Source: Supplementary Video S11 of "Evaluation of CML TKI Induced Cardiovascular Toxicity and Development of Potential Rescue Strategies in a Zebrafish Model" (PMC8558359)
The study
The authors treat zebrafish embryos with tyrosine kinase inhibitors used or developed for chronic myeloid leukemia, alone or together with other drugs, and examine morphology, blood vessels and circulation.

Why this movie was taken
It is one of a series in which ponatinib, a BCR-ABL1 kinase inhibitor, is combined with different anti-hypertensive drugs. The label printed in the frames reads "Ponatinib (3 µM) + Captopril (30 µM)"; captopril is an angiotensin-converting enzyme inhibitor. Drugs were given from 2 to 4 days post fertilization, with the chorion removed, and embryos were examined live at 4 days on a stereo zoom microscope. The paper uses the Tg(kdrl:EGFP) line (GFP in endothelial cells), but this single-panel view appears to be ordinary transmitted light with no fluorescence, so natural colour and dark pigment are seen. It appears to show part of the trunk and tail from the side. No scale bar or clock is visible in the frames supplied; the frame interval is not stated.

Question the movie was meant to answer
What is the state of blood circulation in the trunk of an embryo treated with both drugs?

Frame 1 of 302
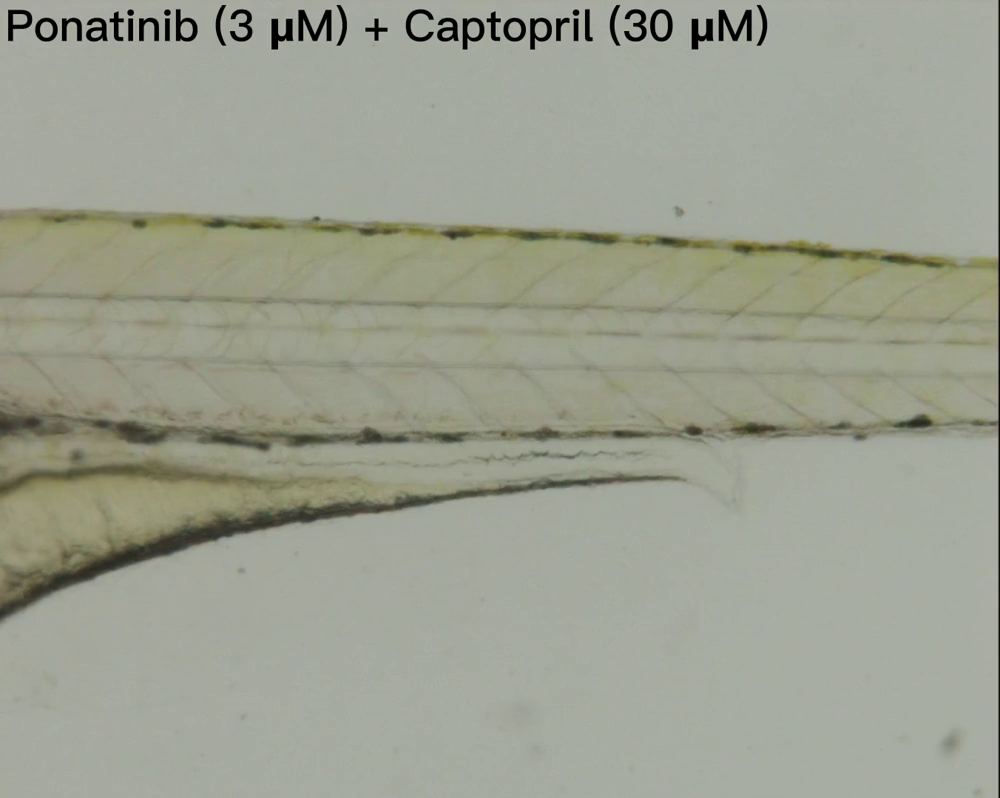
This is the trunk and anterior tail of a 4-day zebrafish, where the heart, out of view toward the thick end of the yolk, normally drives red cells tailward through the dorsal aorta and back through the posterior cardinal vein. Intersegmental vessels run between the muscle segments and link to this axial loop. Chevron-shaped myosepta mark those segments around the vacuolated notochord, and beneath them lie the gut, ending at the vent, and the tapering yolk extension. Unlabelled erythrocytes serve as flow tracers because haemoglobin absorbs light.

Ponatinib inhibits BCR-ABL1 but also VEGF receptors and other kinases, and it is linked to vascular and cardiac toxicity in patients. Captopril blocks angiotensin II production, so the experiment asks whether circulation is preserved when both are present.

The trunk is straight, with orderly segments and an intact notochord, so the tissue shows no gross breakdown. Reddish flecks, probably erythrocytes, lie in sparse, separate groups just above the ventral melanophore stripe, probably in the cardinal vein, and thin out toward the tail. No continuous column of blood fills the axial vessels. That suggests few circulating cells or sluggish, perhaps stalled, flow, but one frame cannot show movement; displacement of these cells in later frames will decide.

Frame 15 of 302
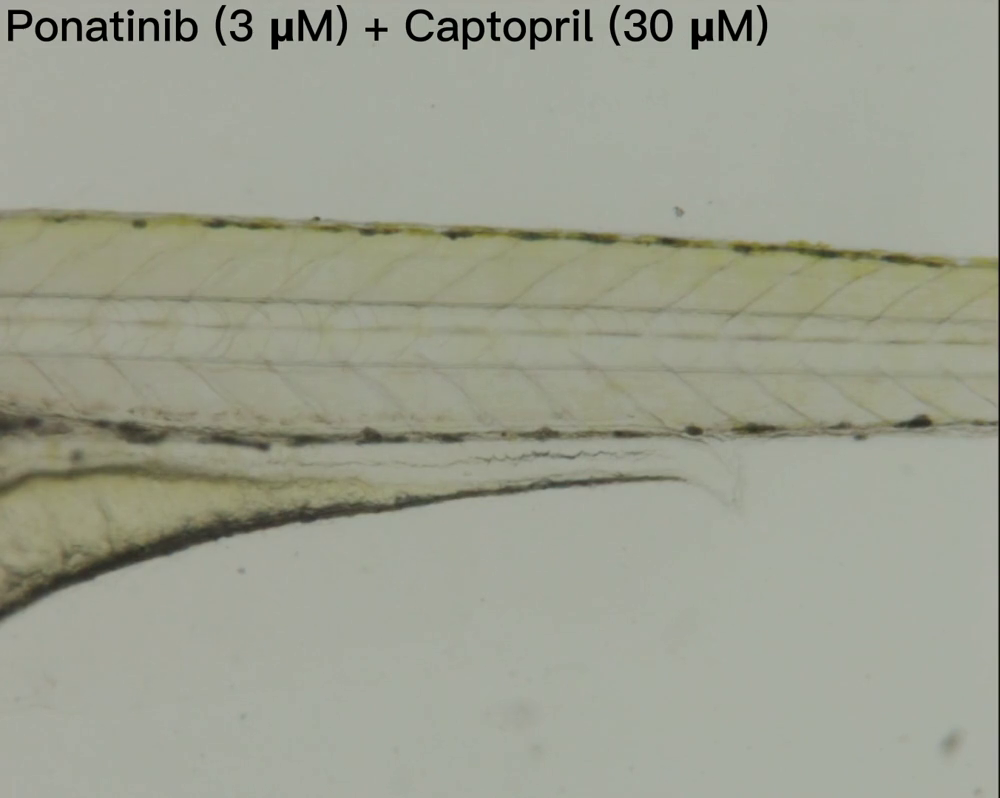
Erythrocytes are moving headward along the ventral axial vessel, so this is the posterior cardinal vein and flow is not stalled. The pattern of cells keeps its order while it shifts toward the trunk, by roughly one cell length where the vein lies above the thick yolk and by less farther back. Most of the step comes in the last few frames of the interval. The myosepta, notochord and melanophores hold their positions, so the body has not moved.

The isolated cells toward the vent are still present and have barely advanced, so the flow slows tailward rather than clearing that stretch.

Faint cell traffic also runs tailward in the dorsal aorta just beneath the notochord, and a cell starts to climb one intersegmental vessel from it. The loop is therefore open, though thinly filled and slow. Weak cardiac output or few red cells could each explain that.

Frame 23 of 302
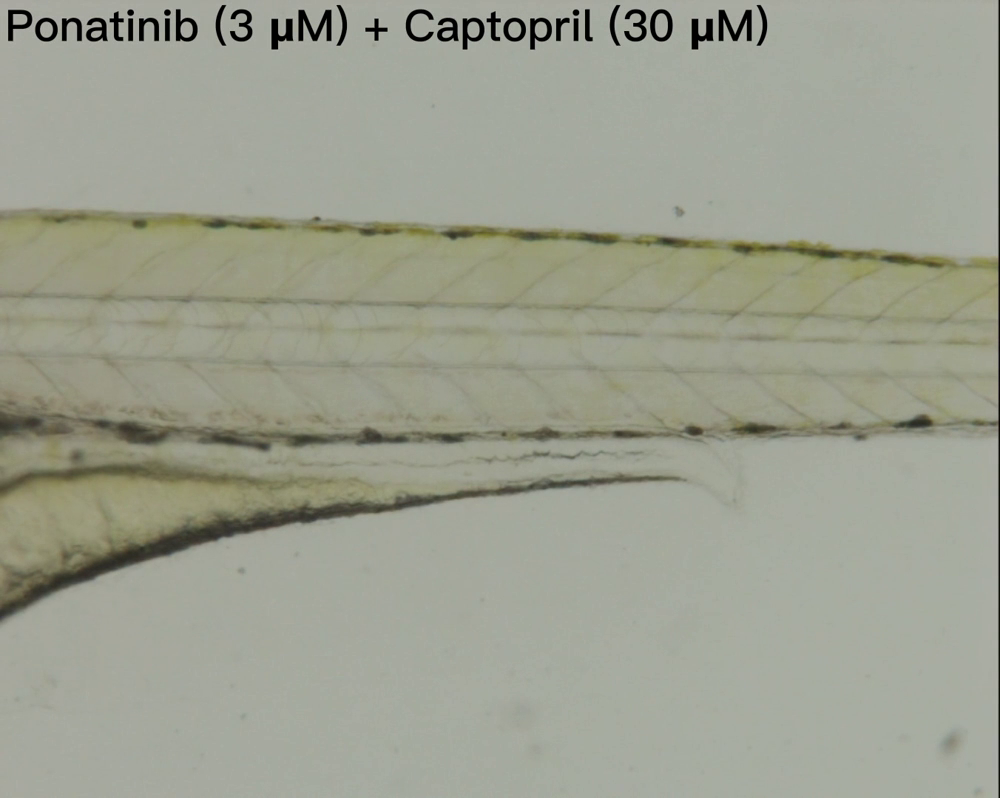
Erythrocytes in the posterior cardinal vein take a clear headward step in this interval. Near the trunk the whole row advances by almost a tenth of a muscle segment in eight frames, faster than before. Over the yolk extension it moves less than half as far. Because neighbouring cells keep their order as they shift, they are being carried by flow rather than jostled in place.

The isolated groups above the posterior yolk extension are the ones seen before, now slightly nearer the trunk. They did not vanish and return.

In the second intersegmental vessel back from the trunk, a cell travels dorsally away from the aorta, which marks this vessel as arterial. The tiny step in the vein and the faster climb in a narrow intersegmental vessel both show that pressure from the heart still reaches the trunk, but the number of cells it moves is small.

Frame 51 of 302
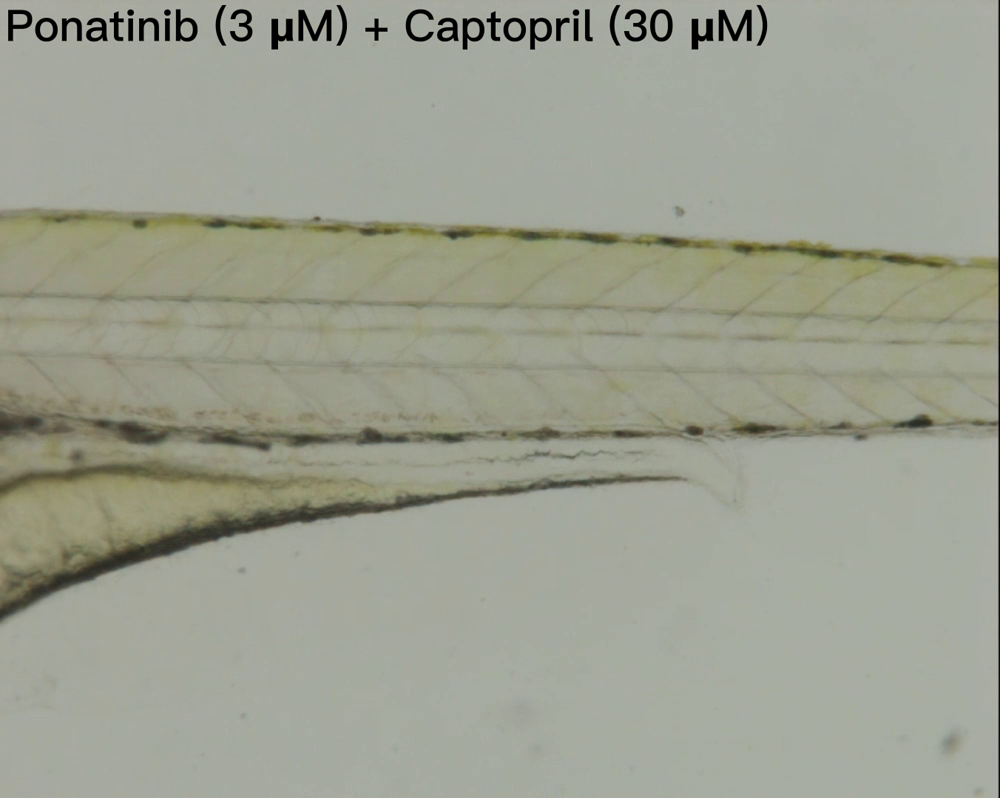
Erythrocytes drain steadily but slowly toward the heart through the posterior cardinal vein. Near the trunk the row moves about a quarter to a third of a muscle segment in this interval, and over the yolk extension only about a tenth. The vein therefore runs faster toward the heart, as expected where intersegmental veins keep adding blood.

The advance comes in small steps about fifteen frames apart, with a near-standstill between them, while nearby melanophores show no such rhythm. These steps are probably heartbeats transmitted weakly to the vein, although the heart is out of view.

The rest of the circuit is also working. Cells pass tailward in the dorsal aorta, and in the third intersegmental vessel back from the trunk a train of cells descends toward the cardinal vein, so that vessel is venous. The circulation is slow and thin but continuous, and weak pumping or few red cells could both limit it.

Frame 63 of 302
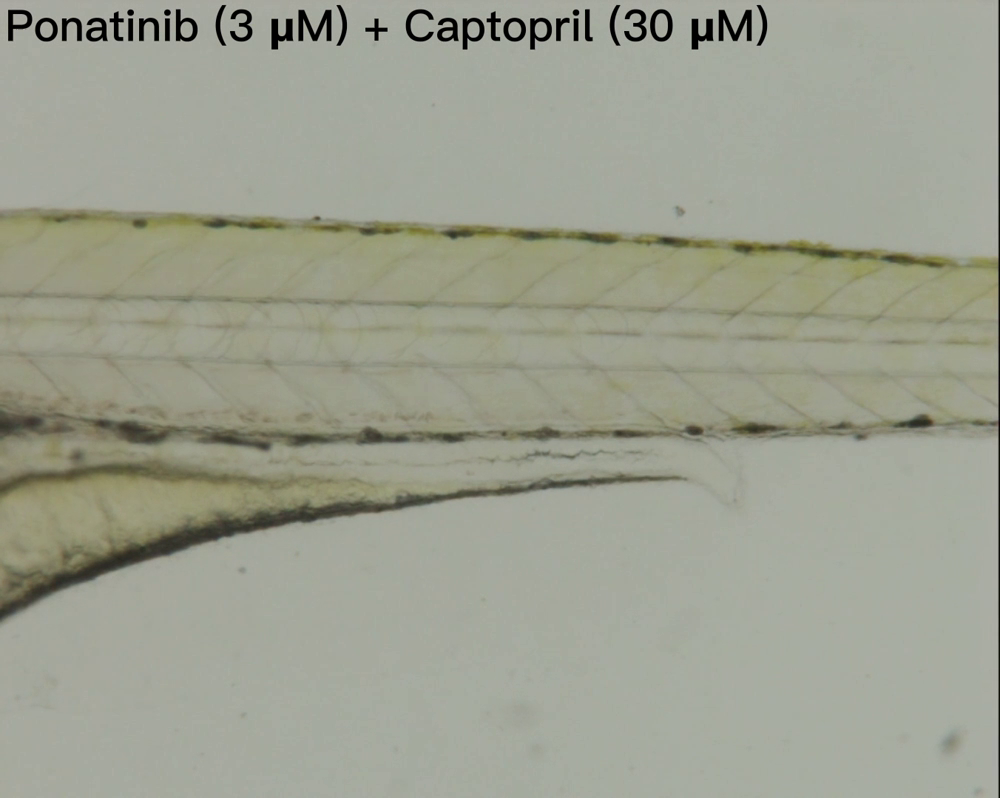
Erythrocytes keep moving headward in the posterior cardinal vein, with no sign of a standstill. Near the trunk the row advances by about one-sixth of a muscle segment in these twelve frames, one of its quicker spells. Over the yolk extension the same ordered row creeps forward by only a fraction of a cell length, which makes it look stationary.

This difference reflects where blood enters the vein: the third intersegmental vessel is delivering a dense train of cells down into it, so the vein carries more flow on the trunk side of that junction. Cells continue to climb the fourth intersegmental vessel from the aorta, so arterial and venous vessels alternate here. The orderly advance argues against back-and-forth rocking.

The vein toward the vent holds almost no cells, so little blood returns from the tail.

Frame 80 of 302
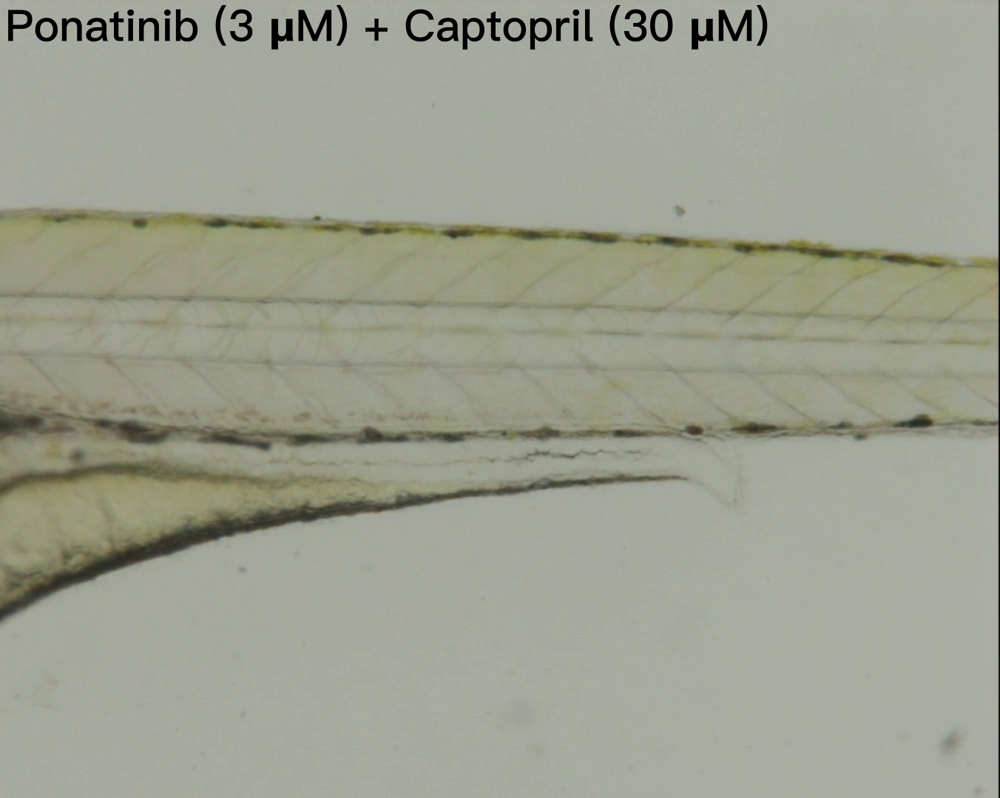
Erythrocytes continue headward in the posterior cardinal vein, somewhat more slowly than just before. The row nearest the trunk moves about a tenth of a segment, and the row over the yolk extension hardly at all. The stretch nearest the trunk stays filled because the third intersegmental vessel is still emptying its train of cells into the vein just behind it.

Farther tailward, the aorta still carries cells as far as the seventh intersegmental vessel, above the posterior yolk extension. One cell there climbs dorsally, so blood does reach this level, although few cells do. Beyond it the axial vessels look almost empty.

The embryo thus keeps a complete but weak loop from aorta through intersegmental vessels to cardinal vein. Whether weak pumping or too few red cells limits it cannot be told from the trunk alone.

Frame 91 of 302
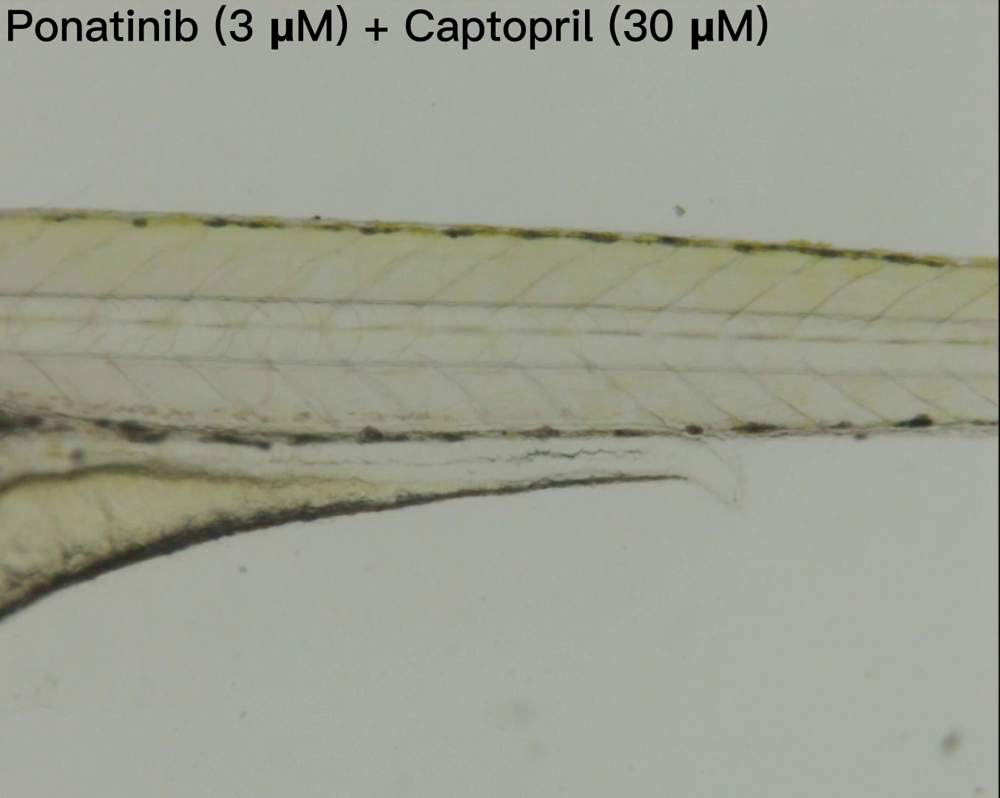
Erythrocytes near the trunk still pass headward in the posterior cardinal vein, but over the yolk extension the row is almost motionless through this interval. The drive on the venous side is therefore briefly weak, and only the stretch fed by intersegmental vessels keeps advancing, by less than one cell length.

The third intersegmental vessel is delivering the tail of its train into the vein. Uneven delivery through such side branches, not pooling, explains why the groups near the trunk keep changing their spacing.

The mark above the posterior yolk extension barely moves in these eleven frames. In such slow plasma that does not show that it is fixed, since neighbouring cells are almost as still. The cells keep their order, so even this slack phase shows no rocking of the column as a whole.

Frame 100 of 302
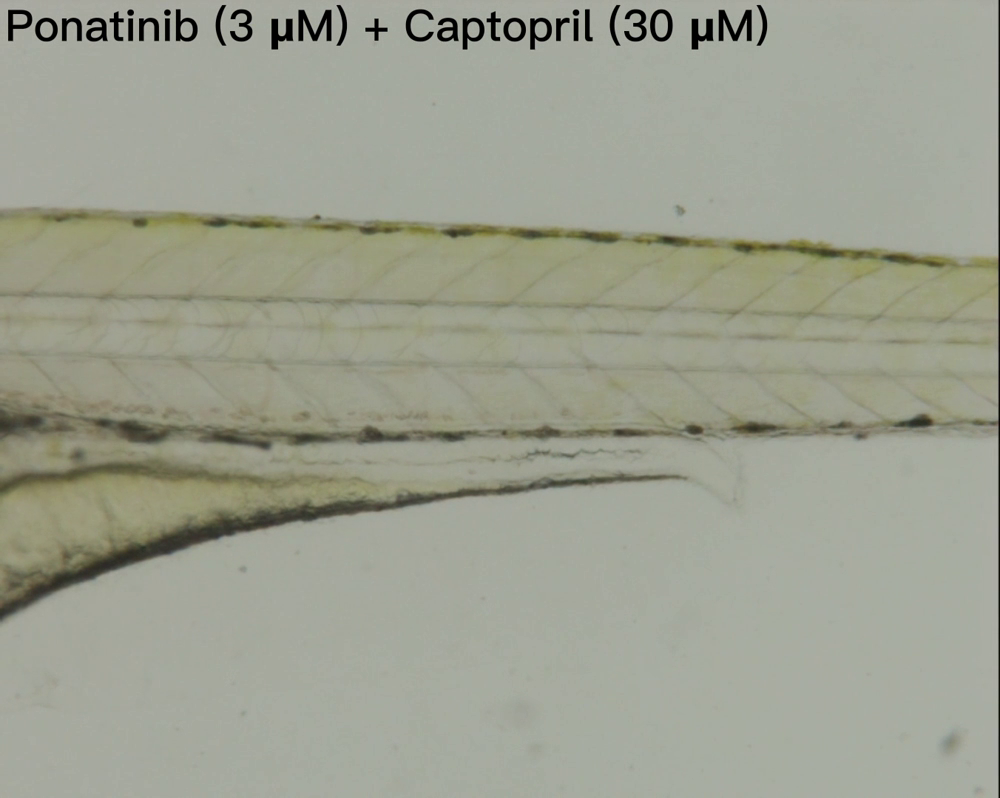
Erythrocytes in the posterior cardinal vein remain in a slow phase. Near the trunk they advance by less than one cell length, and over the yolk extension they creep by about a tenth of that, so the row there looks fixed and becomes more distinct. Their order is unchanged, and no group moves tailward.

Other parts of the loop are more active. Cells continue to descend the third intersegmental vessel toward the vein and to climb the fourth from the aorta. A few also begin to appear in the fifth, above the yolk extension, where little traffic was seen before. Venous return is therefore slow rather than absent.

The nearly stationary flecks are best read as cells in very slow plasma, since the whole row is moving at a similar crawl, rather than as cells lodged against the wall.

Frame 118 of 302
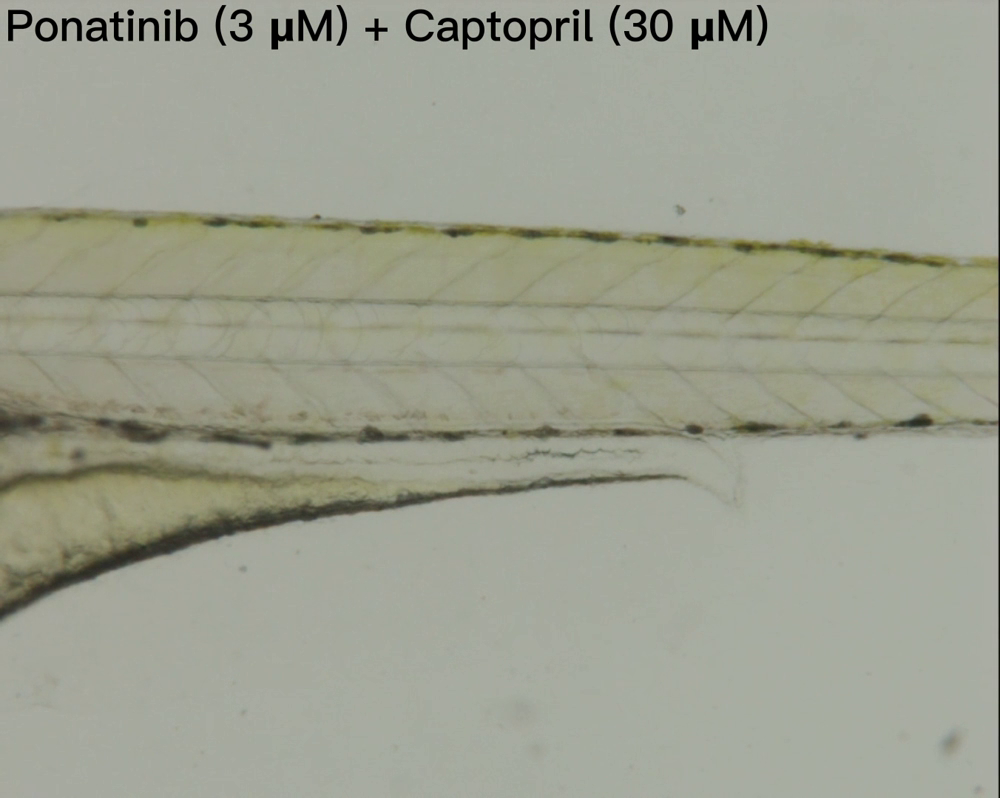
Blood is opening a more posterior route through the trunk. Erythrocytes enter the sixth intersegmental vessel from the aorta for the first time in the movie and start upward. In the fifth, just nearer the head, cells move down toward the cardinal vein. The sixth is therefore arterial and the fifth venous. Meanwhile the aorta behind the sixth vessel almost stops.

In the vein itself, cells near the trunk advance by about one-sixth of a muscle segment and those over the yolk extension by much less, always headward. Spreading of the groups reflects this difference in speed along the vein, because cells nearer the heart are carried faster.

The mark above the posterior yolk extension moves by only a small fraction of a cell length, in keeping with its almost stagnant stretch. The vein toward the vent still holds almost no cells.

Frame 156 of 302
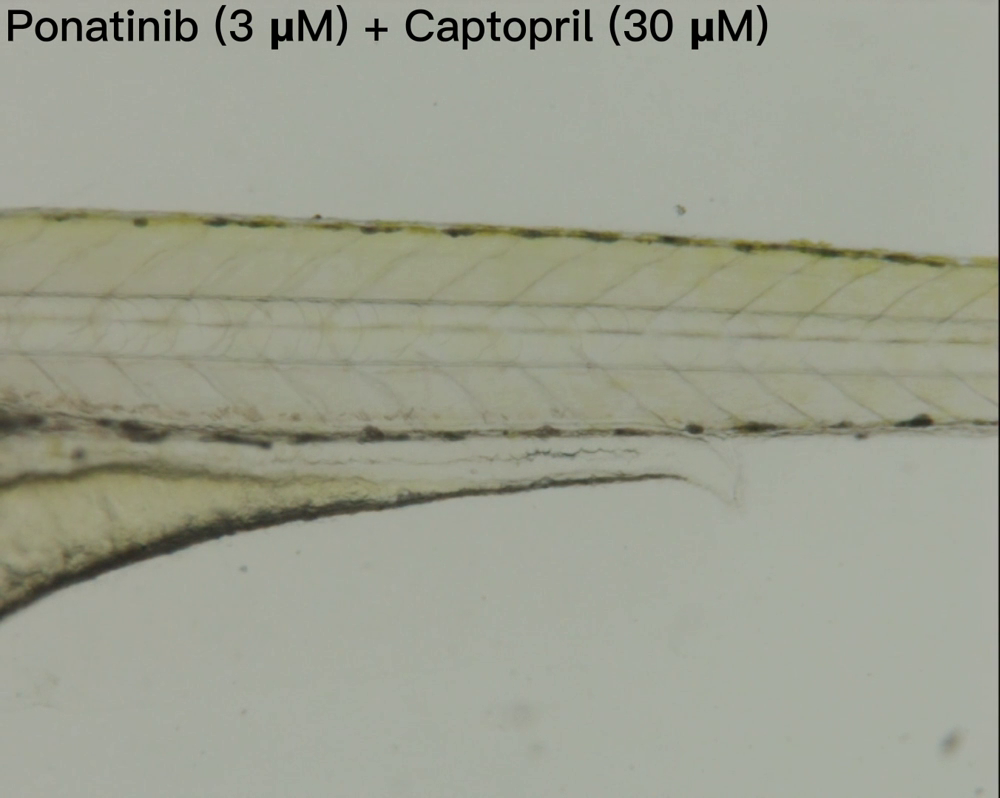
Erythrocytes now perfuse the fifth and sixth intersegmental vessels steadily. Cells climb the sixth from the aorta and descend the fifth to the cardinal vein, at about half to one pixel-width of their narrow track per frame, far slower than in the second vessel nearer the heart. The two are probably joined by the dorsal longitudinal vessel above the spinal cord, where a faint headward shift of cells can be made out between them.

In the cardinal vein, cells near the trunk travel almost a third of a muscle segment headward and those over the yolk extension about a tenth. The order of groups is preserved, so this is one continuous slow drain. The apparent thinning farther back is the same sparse row moving on.

Tailward of the seventh vessel the aorta and vein remain almost empty. Blood turns back through the intersegmental vessels before it reaches the tail.

